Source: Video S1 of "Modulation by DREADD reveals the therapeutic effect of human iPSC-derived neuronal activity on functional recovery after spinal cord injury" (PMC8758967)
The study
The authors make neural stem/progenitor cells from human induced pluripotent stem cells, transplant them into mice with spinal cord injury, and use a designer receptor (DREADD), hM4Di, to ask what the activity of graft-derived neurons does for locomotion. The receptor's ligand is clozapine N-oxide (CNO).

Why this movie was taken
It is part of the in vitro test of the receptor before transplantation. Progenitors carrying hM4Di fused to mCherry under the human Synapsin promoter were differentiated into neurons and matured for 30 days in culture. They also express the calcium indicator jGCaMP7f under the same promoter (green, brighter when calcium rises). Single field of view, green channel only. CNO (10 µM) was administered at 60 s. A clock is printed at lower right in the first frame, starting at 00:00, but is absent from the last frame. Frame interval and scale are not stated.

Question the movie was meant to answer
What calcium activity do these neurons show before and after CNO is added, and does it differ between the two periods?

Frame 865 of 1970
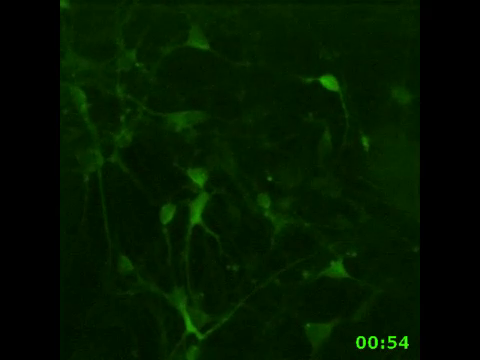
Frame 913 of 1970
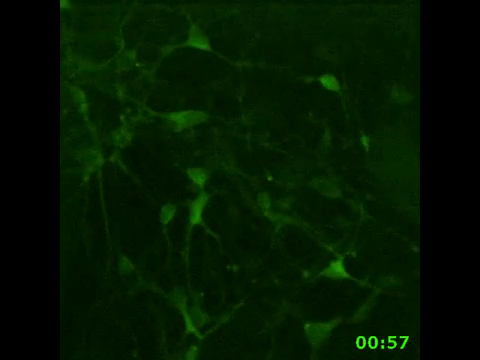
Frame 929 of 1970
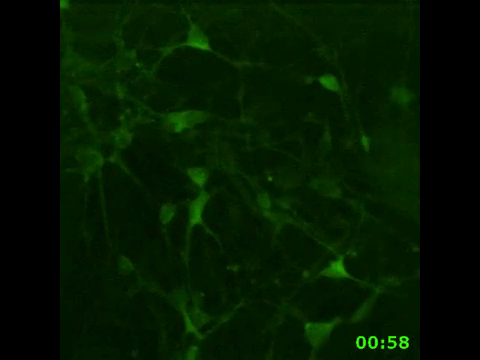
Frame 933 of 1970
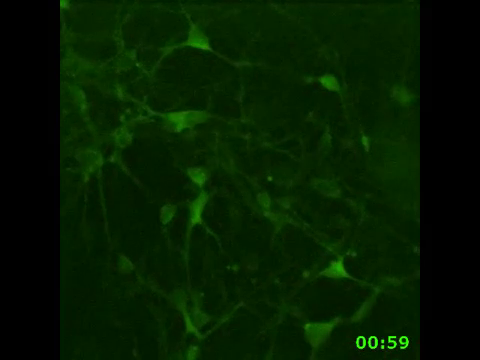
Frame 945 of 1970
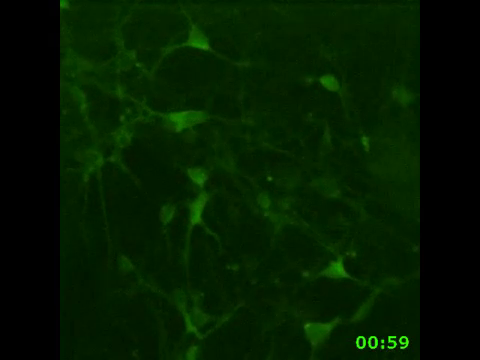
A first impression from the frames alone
CNO period silences one functional set of neurons and spares another. Seen: the bipolar, left elongated, branched and lower central neurons rose within about a second of each other near 00:52. Afterwards they show no clear event to the end of the movie, except one branched-neuron event at 01:07. Other neurons in the same dish resume: the multipolar at 01:21, the spindle at 01:31 and the upper triangular at 01:43. Known: hM4Di can open GIRK channels and reduce transmitter release. Inference: the lost set may depend on synaptic drive from a few suppressed hub neurons, while the spared cells burst intrinsically or carry little receptor. Loss by set would point to a circuit effect and not to cell-by-cell inhibition. The set is small and was grouped by eye, and cells in this culture also pause after addition for reasons other than the receptor.

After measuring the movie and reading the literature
Receptor drug quiets some neurons, spares others
After the silencing drug is added, 7 of 15 human neurons in this one dish show no further calcium flashes while 8 restart, but whether the quiet ones form one connected group, or simply differ by chance or in receptor level, cannot be told from this movie.

Two deciding tests cannot be run here: receptor level per cell (green channel only) and synaptic blockers. The cause is therefore open.

What is seen: before CNO each of 15 units flashes 4-11 times in about a minute. After 75 s, 7 of 15 do not flash again and 8 do. Four of the seven are convincingly flat, with later rises under a sixth of former size; three have looser bounds. The count is 5-7 at most thresholds and 3 at the lowest.

One identity needs correcting. The 'lower central neuron' is two bodies: the lower fired at 52.6 s and fell silent; the upper did not join and fired at 91.7 s.

In the mCherry control, 4 of 4 resolved active cells also pause, then resume at 74-90 s. So part of the pause in the resuming hM4Di cells may come from the addition. With four control cells the contrast in lasting silence is only suggestive (p=0.25).

Are fates truly different, or is everyone equally suppressed and some unlucky? Seven silent exceeds the 3.7 expected (p=0.012), but merging clustered events gives p=0.12. Probably different, not secure.

Do silent cells form one functional set? The gathering near 52 s is at chance level (p=0.37). Over the whole pre-drug minute same-fate cells are slightly more correlated (p=0.015), also after adjusting for distance (p=0.013). Against this, counting the branched neuron's 67.6 s event as activity gives p=0.19, and dropping the bipolar cell gives 0.08. The best-timed chain is split: the upper triangular neuron follows the mid-right oval in 7 of 7 events before and 2 of 3 after; the lower-right triangle in 5 of 7 before and 0 of 3 after. One cell and three events fit either lost transmission or more receptor in that cell.

I favour uneven hM4Di effect between cells plus an addition pause (45%); uniform suppression with chance (25%), circuit loss (20%) and artefact (10%) remain.

The paper reports the mean fall, and Figure 1D plots two cells of this field, both silent ones, with dots matching my counts for the branched cell. It shows neither the resuming cells nor any grouping. The nearest outside paper, PMC11489827, shows hM4Di arresting synchrony presynaptically in mouse slices without a spared set. What is left as new is small: a visible split of fates in one human culture.

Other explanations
(1) Circuit loss, the first reader's account (silent cells depended on synaptic drive): about 20%. Blocker experiment not available.
For: same-fate pairs more correlated pre-CNO than mixed pairs (difference 0.095, p=0.015; most correlated partner shares fate in 12/15, p=0.024); mean r 0.19 silent-silent, 0.05 resume-resume, 0.02 mixed; holds after adjusting for distance (p=0.013). hM4Di can act purely presynaptically (PMC11489827).
Against: classing fate from 62 s gives p=0.19 (partner p=0.30; distance-adjusted p=0.21); dropping bipolar gives p=0.08, dropping branched 0.055; partner test with global signal removed p=0.08. The 52 s event is at chance level.
The best-timed chain is split: upper triangular follows the oval in 7/7 pre and 2/3 post events; lower-right triangle in 5/7 pre and 0/3 post. One triangle cell and three events; it fits lost transmission or more receptor in that cell. The triangle also had 2 pre-CNO events apart from the oval.

(2) Uniform partial suppression plus chance in ~65 s: about 25%. For: burst-merged test p=0.12, from 62 s leave-one-out p up to 0.065; 7/15 against 0/4 p=0.25. Against: p=0.012 unmerged; bipolar goes from 6 events to a flat trace.

(3) Addition effect, focus or bleaching: about 10%. For: field jump in both movies; a faint round body appears beside the mid-small cell, so focus or debris did change; vehicle-only addition was not filmed. Against: in-plane drift 0.1 px or less; silent cells stay visible; 4/4 control cells resume.

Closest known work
PMC8758967 (source, opened): same field, same silence in the bipolar and branched cells, mean suppression. Left as new: the 7/8 split with the resuming cells, which it does not plot, and any test of pre-drug grouping.
PMC11489827 (opened, passages; nearest outside paper): hM4Di in developing mouse hippocampal glutamatergic neurons stops network synchrony by presynaptic silencing without somatic hyperpolarisation; calcium transients fall from 1.4 to 0.0/min with C21. Same: Gi-DREADD, calcium imaging, circuit mechanism. Differs: mouse slice, near-complete loss, no spared set.
PMC7198714 (opened, passages): blocking AMPA transmission in rat spinal cultures stops bursts and leaves intrinsic firing at about 30% of electrodes. Same: a surviving intrinsic minority. Differs: CNQX, not hM4Di.
PMC9336219 (opened, passages): hM4Di-mCherry and GCaMP6m in rat cortical slice cultures; CNO reduced activity, lasting in all cells recorded; receptor heterogeneous within neurons. Differs: sparse transfection, no grouping.

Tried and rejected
52 s as a special network event: chance level, p=0.37. Hierarchical clustering: strict cuts give few multi-cell clusters and the best one mixes fates. Event-triggered averages: no clear response in silent cells after CNO; the lower-right triangle's 1.9-unit rise at 103.6 s is about 1.5 noise SD. Pre-CNO count, brightness, amplitude and spatial closeness do not predict silence. Drift rejected. My earlier 16-unit figure (8 silent, p=0.006) counted a process with r=0.95 to the lower-right triangle as a separate cell and is replaced by the 15-unit figures of a check. Strong heterogeneity was downgraded after the burst-merged test (p=0.12).

